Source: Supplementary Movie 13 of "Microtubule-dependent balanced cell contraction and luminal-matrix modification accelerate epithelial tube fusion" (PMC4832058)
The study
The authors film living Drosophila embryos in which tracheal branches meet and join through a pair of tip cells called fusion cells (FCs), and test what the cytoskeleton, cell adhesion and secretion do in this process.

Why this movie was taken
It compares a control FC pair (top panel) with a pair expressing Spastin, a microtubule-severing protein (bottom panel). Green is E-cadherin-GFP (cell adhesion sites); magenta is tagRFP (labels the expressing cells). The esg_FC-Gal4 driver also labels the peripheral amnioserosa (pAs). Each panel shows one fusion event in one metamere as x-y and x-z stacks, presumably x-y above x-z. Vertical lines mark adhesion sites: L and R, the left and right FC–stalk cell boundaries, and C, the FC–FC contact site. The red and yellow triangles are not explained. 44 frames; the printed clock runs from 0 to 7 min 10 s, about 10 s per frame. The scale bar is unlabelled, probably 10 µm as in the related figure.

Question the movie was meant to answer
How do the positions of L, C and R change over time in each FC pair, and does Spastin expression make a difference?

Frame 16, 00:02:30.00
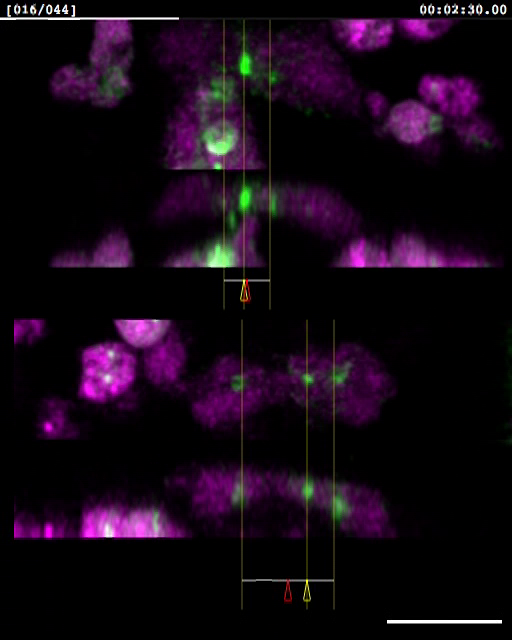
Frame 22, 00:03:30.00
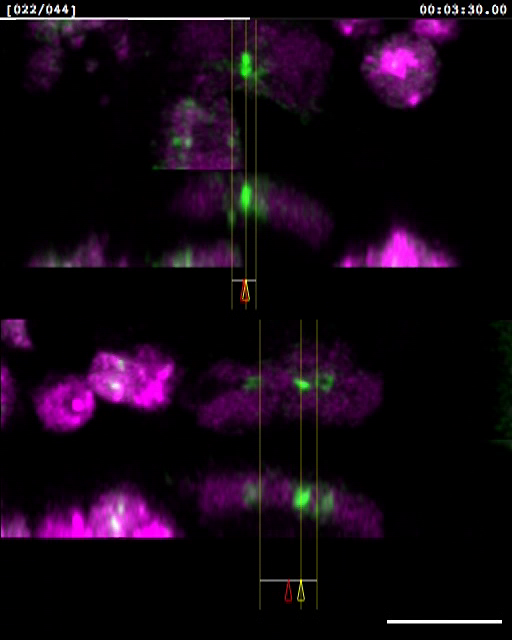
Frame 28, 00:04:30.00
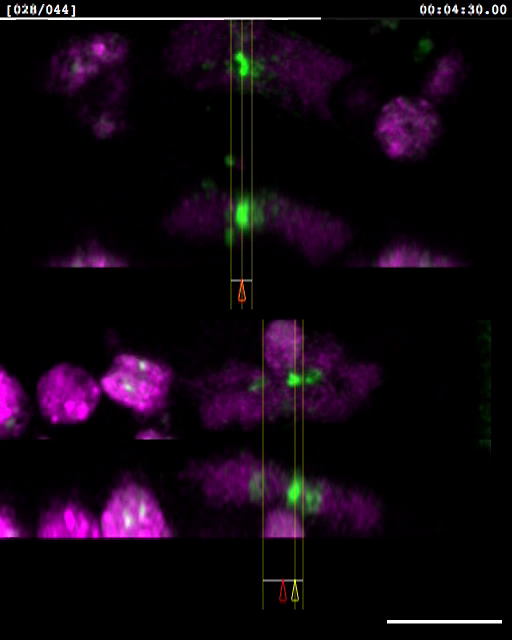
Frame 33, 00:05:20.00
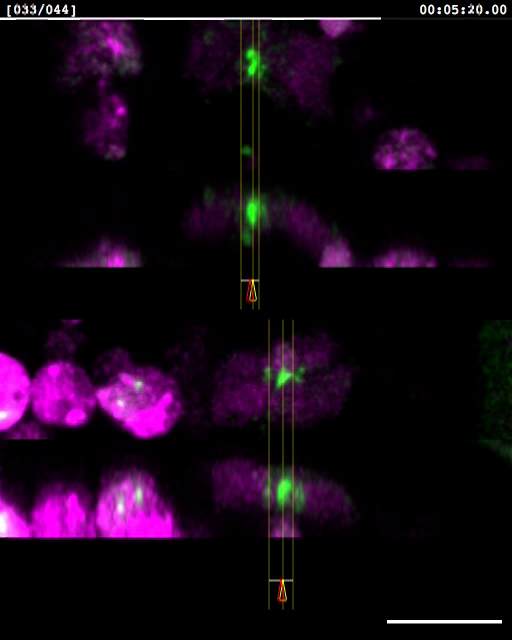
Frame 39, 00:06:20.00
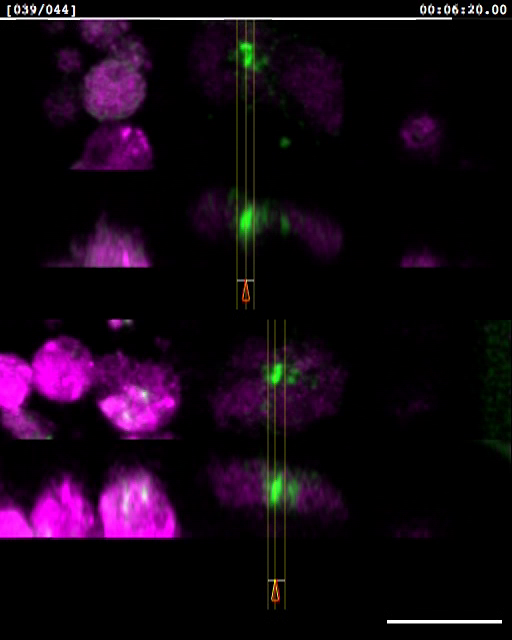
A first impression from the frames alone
Pause followed by an inward jump of the lagging junction. After slowing near 3.4 µm at 4:10–4:30, L–R drops by about 1 µm within one 10 s interval, almost all on the left. The left E-cadherin patch makes the same move, so it is not only a marker shift. Smooth contraction would not predict a pause and then a jump. Release of a mechanical resistance, a contractile pulse, or stalk lumen tissue suddenly pushing in are all possible (inference).

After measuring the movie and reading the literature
Junction step is real but not unusual
In one microtubule-severed cell pair a junction makes no net progress for three frames and then moves about one micrometre closer to the contact site, but frames are about one minute apart rather than ten seconds and steps this large are expected from the paper's own statistics and are more frequent in the control pair.

When two tracheal fusion cells meet, each shortens and draws its stalk junction toward the shared contact. In the Spastin pair the first reader saw the left junction pause and then jump about 1 µm in 10 s. What could not be tested: a second Spastin pair, faster sampling, and any force, myosin or lumen signal. The cause therefore stays open.

The step is real in this one pair (1 of 35 intervals). The E-cadherin patch, tracked without using the drawn left line, comes 0.8–1.1 µm closer to the contact between frames 28 and 29 in xy, xz and 3D. This corrected my own first reading, which had blamed the markers; they overstate the xy change (1.31 µm) but did not create it. The pause is less clean. The left cell first stretched by 0.75–0.97 µm, recoiled, and then stalled for one interval, so there was no net progress over frames 25–28. In image coordinates the left patch moved only 0.3 µm at the step, and the contact and right patches moved left by about 0.5 µm (one threshold).

The time scale is wrong in the movie. Fig. 5a, made from it, is labelled in hours and minutes, and its lengths match frames about 1, 11, 21–22 and 29–32 for 0, 10, 20 and 30 min. Frames are about a minute apart. Mean rates of 0.35 and 0.64 µm/min then agree with the published plot.

At that spacing the step is not unusual in size. The paper gives -0.17±0.79 µm/min per Spastin cell, so about 2.6 steps like the marker step are expected in 35 intervals. L–R steps of at least 1 µm occur in 4 of 21 control intervals and 1 of 35 Spastin intervals.

Some results point the other way. The step is the most extreme in the Spastin L–R markers and in xz patch C–L. A plateau followed by such a drop arises in 3–5% of simulated runs and in none of 21 control intervals, although the pattern was picked after looking. A control pair in Movie 6 holds and then moves, but gradually. The tug-of-war fraction does not separate the genotypes here (19/35 and 12/21).

The authors already report that without microtubules fusion cells relax after contracting and pull unevenly. What remains is one undescribed stretch, stall and step that fits those statistics. A slip past a resistance is not excluded, but it is an inference from a single event.

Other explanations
Release of a resistance, or a contractile pulse: ~12%. For: patch C–L falls 0.8–1.1 µm in one interval after no net progress over frames 25–28. Against: sampling of ~60 s cannot tell a jump from smooth motion; one event; size expected from published spread.

Marker or projection error as the main cause: ~7%. For: the marker overstates the step in xy (-1.31 against -0.8 to -0.9), and the left line-to-patch offset varies 3–12 px. Against: the step survives in xy, xz and 3D.

Underlying pA cell as obstacle: ~4%. For: pA signal between the lines is high at frames 27–28 (~102), low at 29 (32). Against: it rises again at 31–33 (57–71); the display is cropped at the L and R lines; noticed afterwards.

Stalk or lumen tissue pushing in: ~2%. Against: in image coordinates the left patch moves only 0.27 µm while contact and right patches move ~0.5 µm toward it. No lumen marker, so untested.

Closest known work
PMC4832058 (source; opened). Same: the same movie and measures; contraction and relaxation fluctuate and are unbalanced under Spastin. Left over: one undescribed stretch, stall and step.

PMC5589913 (opened at selected passages). Same: contractile steps that reverse when a ratchet (Rab35) is lost. Differs: germ-band cell interfaces, no microtubule severing or tube fusion.

PMC7403717, PMC4445457 (search summaries only): ratcheted and unratcheted apical pulses in gastrulation.

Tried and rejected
My first reading, that the patch shortens steadily over frames 26–30 and the jump is mostly marker artefact, was rejected: it rested on the xy track, while xz and 3D tracks free of the L marker show a near-stall at 27->28 and a step of about 0.8–1.1 µm. An earlier 3D track put the large step at 29->30 (-0.85, with -0.19 at 28->29); the retest puts it at 28->29. Viterbi tracker collapsed onto the contact spot; discarded. Threshold line detection missed lines. RFP registration was too crude to exclude drift. Movie 12 has 5 frames; Movie 10 has no Spastin and the same nominal clock; Movie 5 viewed, not measured.

